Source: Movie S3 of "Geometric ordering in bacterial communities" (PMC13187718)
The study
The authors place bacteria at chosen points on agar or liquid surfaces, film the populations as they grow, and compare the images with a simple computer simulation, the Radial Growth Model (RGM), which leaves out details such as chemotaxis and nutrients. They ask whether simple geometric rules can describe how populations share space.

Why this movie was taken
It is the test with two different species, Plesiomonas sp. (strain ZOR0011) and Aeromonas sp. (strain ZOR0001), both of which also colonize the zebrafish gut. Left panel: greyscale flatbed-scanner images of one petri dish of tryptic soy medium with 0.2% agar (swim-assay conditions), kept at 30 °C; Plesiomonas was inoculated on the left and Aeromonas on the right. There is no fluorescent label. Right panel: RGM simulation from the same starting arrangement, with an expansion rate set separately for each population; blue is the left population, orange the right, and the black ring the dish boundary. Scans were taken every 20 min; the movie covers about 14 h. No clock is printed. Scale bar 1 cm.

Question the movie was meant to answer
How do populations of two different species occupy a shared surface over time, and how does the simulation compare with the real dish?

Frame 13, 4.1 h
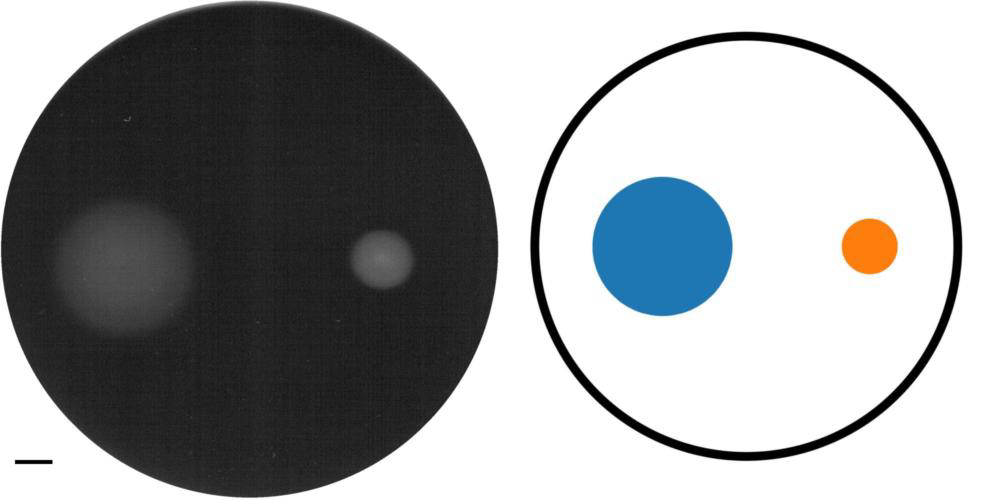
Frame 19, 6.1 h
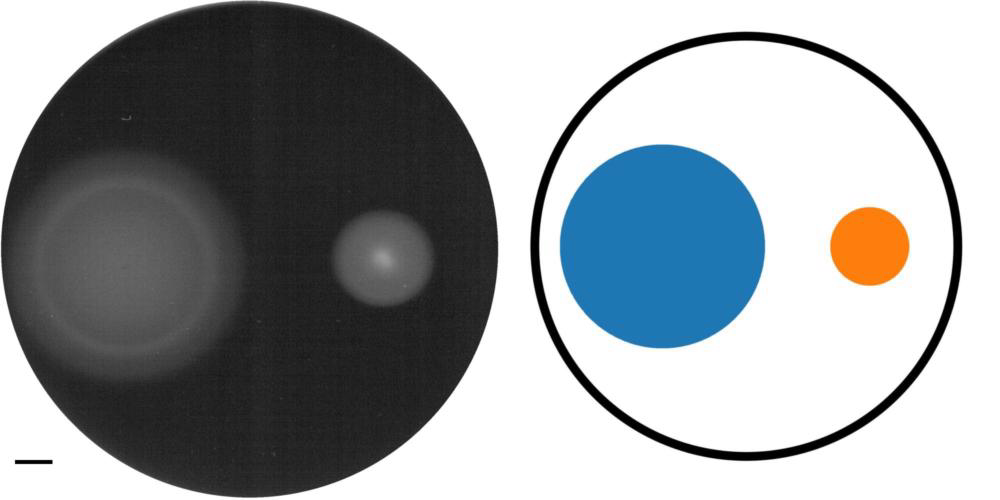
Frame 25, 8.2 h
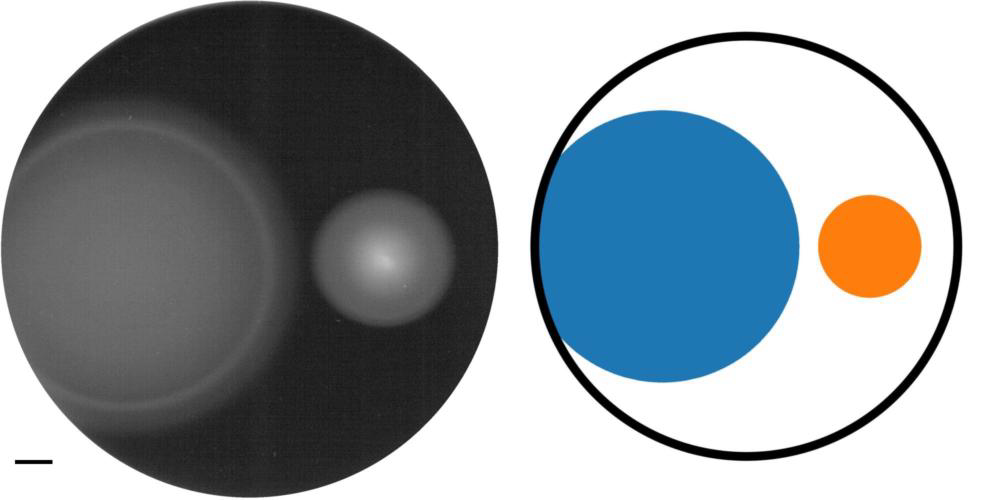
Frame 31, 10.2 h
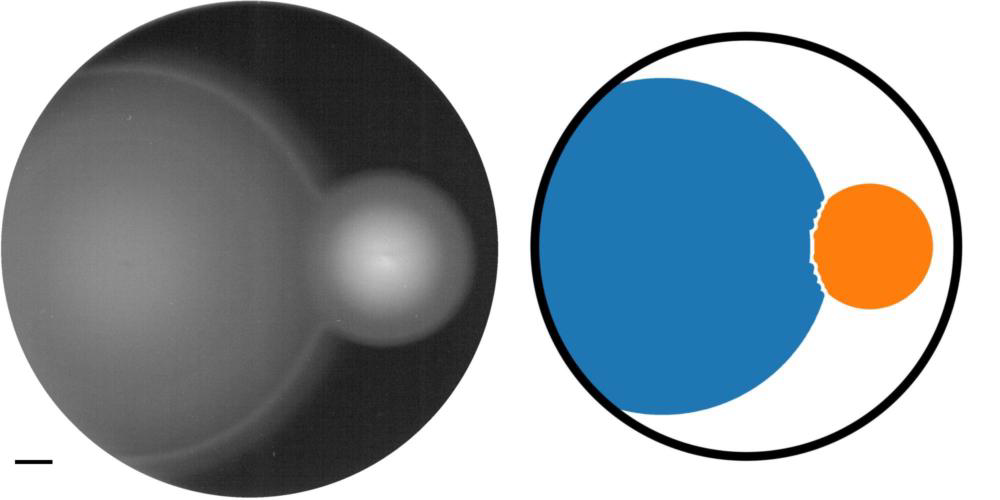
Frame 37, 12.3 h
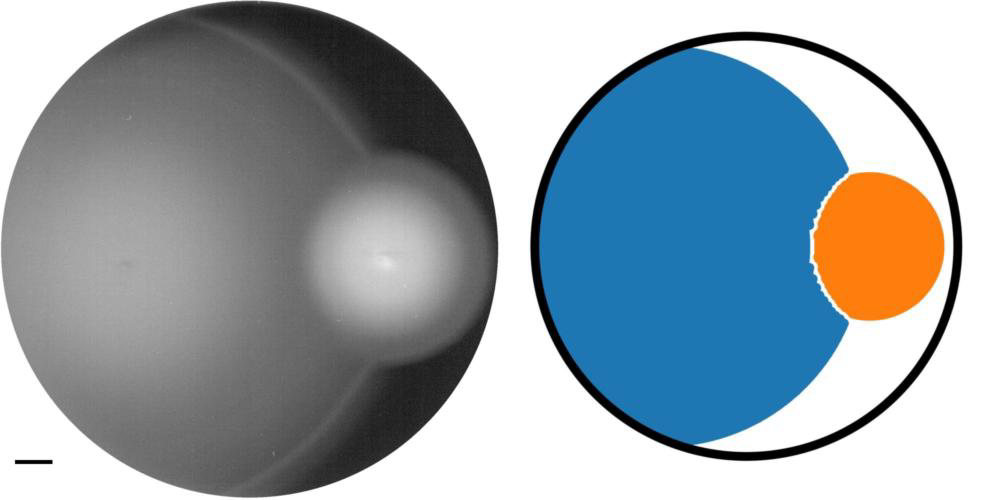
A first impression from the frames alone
The second Plesiomonas ring travels faster than the front it follows. Seen: from about 4.8 h a narrow dense ring lies inside the diffuse edge. It moves at nearly 8 mm/h, while the detectable edge moves at about 6.5-7 mm/h, so the gap shrinks slowly from about 10 to 9 mm between 6.1 and 8.2 h. Established: sequential chemotactic bands in soft agar normally have the fastest band outermost, each using a different attractant. Inference: a trailing band that gains on its leader is not a simple stable two-attractant sequence. It could be a state-change wave (oxygen, amino-acid switch, density threshold) whose delay behind the front shortens, or a faster swimmer subpopulation. The apparent edge could also be lagging because of the detection limit. Extrapolating at constant speed puts the ring's launch near the inoculation site at roughly 3.3 h, although no ring is visible then.

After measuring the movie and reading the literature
Inner bacterial ring gains, then the chase slows
In one dish of spreading Plesiomonas bacteria, a dense ring behind the edge moved about 10% faster than the edge for some three and a half hours, after which the chase slowed sharply, stopping or nearly stopping in two of three directions measured but not in the third.

What cannot be settled comes first. There is one Plesiomonas dish, three usable directions, and no measurement of any chemical, so the cause is inference. In one direction the chase described below never fully stops.

On soft agar, swimming bacteria consume what surrounds them and follow the gradient they create. Here a diffuse leading edge is followed by a narrow dense ring. The first reader saw the ring moving faster than the edge and argued that this was not a simple pair of chemotactic bands.

The speeds hold for the period the reader measured. Between 4.7 and 8.4 h the ring moves at about 7.6 mm/h and the edge at 6.7-6.95 mm/h, in 3 of 3 sectors and at all three main edge thresholds, 9 of 9 fits. A faint edge slipping below detection does not explain it.

The difference then shrinks. In 9 of 9 fits the gap closes at about 1 mm/h at first, about 0.6 mm/h later, and 0.08-0.22 mm/h by 8.3-10 h. In the lower right it then stops within error. The downward sector has too few late frames to say. In the upper right it goes on closing at about 0.3 mm/h to 11.7 h. A levelling-off curve fits better than a straight line in 9 of 9 cases, though neighbouring frames are not independent. The ring's density stays nearly constant while the shoulder ahead of it thins and the edge speeds up.

The likeliest reading is a start-up transient that relaxes toward a steady travelling shape. A generic simulation with growth and two attractants, not fitted to the dish, made the inner front faster at first in 45 of 45 scored sets; the difference shrank in 37, but speeds matched within 5% in only 15, and 27 further sets were too short to score. So a gaining inner band is no argument against two ordinary cues, yet locking is not guaranteed either, and slow continued catch-up remains a real rival. Serine then aspartate, oxygen, or a density-triggered switch cannot be told apart.

V. cholerae in Movie S1 has no comparable ring; its front narrows modestly in 4 of 4 sectors. A probable missing scan between frames 10 and 11 precedes all ring fits.

The source paper shows the ring in Fig. 3C without comment and reports no front kinetics in the passages and figures examined. Two-ring colonies are known in Salmonella, and steady fronts after a delay in E. coli. What is left as new is the time course of the gap in one dish. A larger single-species plate would show whether the ring locks or merges; defined medium with single attractants would name the cue.

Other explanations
(1) Detection-limit lag of the edge: against, same slope at 10, 16 and 25 grey levels in 3 of 3 sectors; partly for, closure is smaller at 35. About 5%. (2) Slow continuing catch-up, i.e. inner band would eventually merge: for, upper right still closing at -0.27 to -0.33 mm/h at 9.5-11.7 h, and the model also does this in some sets; against, lower right stopped. About 25%; needs a larger dish. (3) Faster swimmer subpopulation: not directly tested; a smooth ring and similar early speeds in three sectors make a local mutant unlikely. About 5%. (4) Density- or oxygen-triggered state change without chemotaxis: ring at near-constant local density fits; not separable from a second-cue band here. About 25-30% as the ring's cause. (5) Warming, drying or a wall/Aeromonas effect late in the run: not tested; could explain the sector difference after 9.5 h. (6) Time-base fault: the likely missing scan precedes the fits and cannot create a ring-edge difference.

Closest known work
Nearest opened: PMC3718329 (passages), Salmonella on motility agar forms two concentric rings, outer serine and inner aspartate; same structure, different species, no ring-gap kinetics in passages read. PMC12873837 (passages): E. coli fronts form after a delay, then hold steady speed and shape; one front. PMC6448878 (passages): wild Enterobacter swarm-band speeds. PMC8536744 (passages): inoculum size sets band delay. PMC4829188 (abstract only): two E. coli populations synchronise their pulses. Left as new: only the measured time course of the ring-edge gap in one Plesiomonas dish. Adler 1966 and Wolfe and Berg 1989 are recalled leads, not opened.

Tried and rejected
A check: edge search failed on empty bins near the inoculation point; redone in a check. The 65-90 degree upward sector gave no fits there and was dropped; the first crude analysis does show edges moving there. A check: simulation with over-strong sensing gave an unrealistic collapsed front and little or no trailing structure; replaced by the scan in checks. My first draft said the model locks in most sets and quoted only threshold 10 late in the run; a check gave 15 of 45, and the other thresholds and late windows are now reported. Ten literature searches (titles and abstracts only) found no paper measuring such a chase, which is weak evidence of absence.

